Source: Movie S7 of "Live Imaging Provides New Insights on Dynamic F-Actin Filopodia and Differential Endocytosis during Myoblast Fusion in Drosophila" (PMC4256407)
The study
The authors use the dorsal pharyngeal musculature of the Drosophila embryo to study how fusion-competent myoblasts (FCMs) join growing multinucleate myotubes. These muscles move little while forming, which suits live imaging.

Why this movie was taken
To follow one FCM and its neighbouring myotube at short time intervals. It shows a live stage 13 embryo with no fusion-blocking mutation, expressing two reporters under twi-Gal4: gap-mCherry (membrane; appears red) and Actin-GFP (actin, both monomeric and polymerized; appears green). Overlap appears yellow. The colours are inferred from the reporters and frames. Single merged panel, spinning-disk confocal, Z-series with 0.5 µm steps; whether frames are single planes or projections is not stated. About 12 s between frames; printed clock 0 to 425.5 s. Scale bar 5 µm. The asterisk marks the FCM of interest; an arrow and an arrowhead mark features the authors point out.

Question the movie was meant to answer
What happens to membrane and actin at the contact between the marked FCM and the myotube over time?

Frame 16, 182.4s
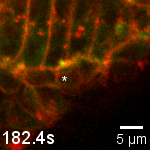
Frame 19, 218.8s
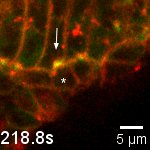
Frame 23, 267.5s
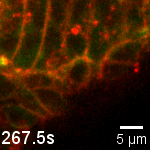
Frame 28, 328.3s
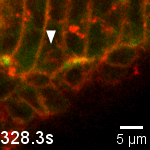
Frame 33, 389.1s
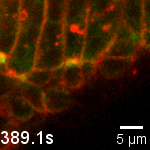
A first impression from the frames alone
Fusion-site membrane enters the myotube as a cloud, fragments, and outlives the actin focus by over a minute. Frames show Actin-GFP becoming patchy and vanishing over frames 20-22. Over the same frames gap-mCherry loosens into a haze about 3-4 µm across inside the myotube, with puncta and short streaks by frames 24-27 and only threads by frames 29-30. It spreads inward rather than simply fading in the boundary. Inference: the opposed membranes are removed by folding or vesiculation into the receiving cell after the actin has gone, so membrane clearance may be a separate step. Alternatives are the FCM's own plasma membrane or organelles spilling in, an obliquely cut sheet of FCM membrane, or focal drift.

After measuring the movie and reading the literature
Membrane debris lingers after muscle cells fuse
In one filmed fusion of a fly muscle precursor with a growing fibre, the actin knot at the contact vanishes within about half a minute while a patch of membrane debris spreads about 2-3 µm into the fibre and takes roughly two minutes to fade; the paper already shows this debris.

Untested first: nothing here marks the fusion pore, the cell of origin of the membrane, or endocytosis, and the Z-stack is not available. What follows describes one fusion event, with a second (Movie S6) supporting only the presence of debris.

A fusion-competent myoblast (FCM) joins a fly pharyngeal myotube. Its Actin-GFP focus collapses from a summed excess of 3573 in frame 20 to 2 in frame 22, about 24 s. Just inside the myotube gap-mCherry stays high: 120 in frame 20, 101 in frame 24, 66 in frame 29 and 40 in frame 32, against 37-46 in the neighbouring myotube over frames 13-33. Nested boxes show that the haze travels: red peaks at frame 20 near the contact, frame 24 deeper and frame 27 deeper still, an advance of about 2-2.6 µm in about 85 s, with almost no green in the deeper boxes. Brightness drift is small and neighbouring walls stay sharp, so bleaching or global defocus does not explain it. A local tilt remains possible.

Some measurements go against the first reader's version. The contact edge itself clears about 24 s after its actin, so only the interior cloud is late. Red already bulges beyond the actin in frame 20, so spreading begins as the focus breaks up, not after. Automatic puncta counts failed to separate from controls; puncta are seen by eye. In the FCM's place green rises in 5 of 5 box placements, but red was already high in frames 13-14, so its gain is modest in 3 of 5. No clean hole in the boundary was found.

The best explanation is that contact membrane breaks up at fusion and is left as debris in the syncytium. Movie S6 shows a membrane mass turning into separate bodies. FCM organelles may contribute. The lag needs no separately controlled step, since actin subunits disperse faster than membrane fragments (established knowledge plus inference).

The source paper already reports this. It describes gap-enriched debris at overt fusion that later disappears, prints this event in Fig. 6B, and links puncta to Sns, Rab5 and LAMP in Fig. 7, with Rab5 perturbation in Fig. S6. Fig. S2 could not be opened. A review repeats the reading; a key podosome paper was not accessible. What is left as new is timing and distance from one event, so interest is low.

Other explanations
1. FCM internal membranes or organelles carrying gap-mCherry spill in. For: both cells carry the reporter; red and green rise in the FCM's place at the same time. Against: the haze starts where the bright contact membrane was and peaks progressively deeper. Not excluded; about 30% as a substantial contributor.
2. Oblique cut through membrane or local Z movement. For: Z handling of the movie not stated; the FCM body changes look at f20-21; the scan for a boundary hole found none. Against: steady neighbour walls and FCM, inward order of peaks, and separate bodies in 3D in a second event. A local tilt cannot be excluded without the stack; about 8% as main cause.
3. Bleaching or scaling. Field drift under 10% against over 90% loss of cloud excess; under 2%.
4. No separate step: actin subunits diffuse away fast and membrane fragments cannot (established knowledge), so a lag is expected. The early clearance of the contact edge fits this. About 65% that it is enough to explain the lag.

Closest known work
Nearest: PMC4256407 (the source; opened): same event, same debris, same frames in Fig. 6B and an endocytosis reading. Left as new: only numbers from one event - the lag, the 2-2.6 µm inward advance and the green rise in the FCM's place.
PMC8834112 (review; passages opened): restates endocytic vesicles at the fusion site from Haralalka et al. 2014; notes dominant-negative Dynamin alters myoblast specification. Same reading, no timing in the passages seen.
PMC4546610 (Dia; passages opened): focus then pore; no debris passages found.
PMC5047678 (Kette; opened, searched terms gave no match): junction dissolution by its title; no live debris found.
PMC2995175 (invasive podosome): tried, not in the open collection, so whether it times pore opening against focus loss is untested.

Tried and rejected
Global defocus or stage jump (neighbour wall contrast steady); bleaching or splices; LoG puncta counting (not separated from control); boundary-gap scan (no clean hole); the weaker focus at frames 14-15 as a no-debris control (focus only dimmed, so not a valid control); 'red doubles in the FCM' narrowed because frames 13-14 were already high. Literature searches gave no closer open paper.

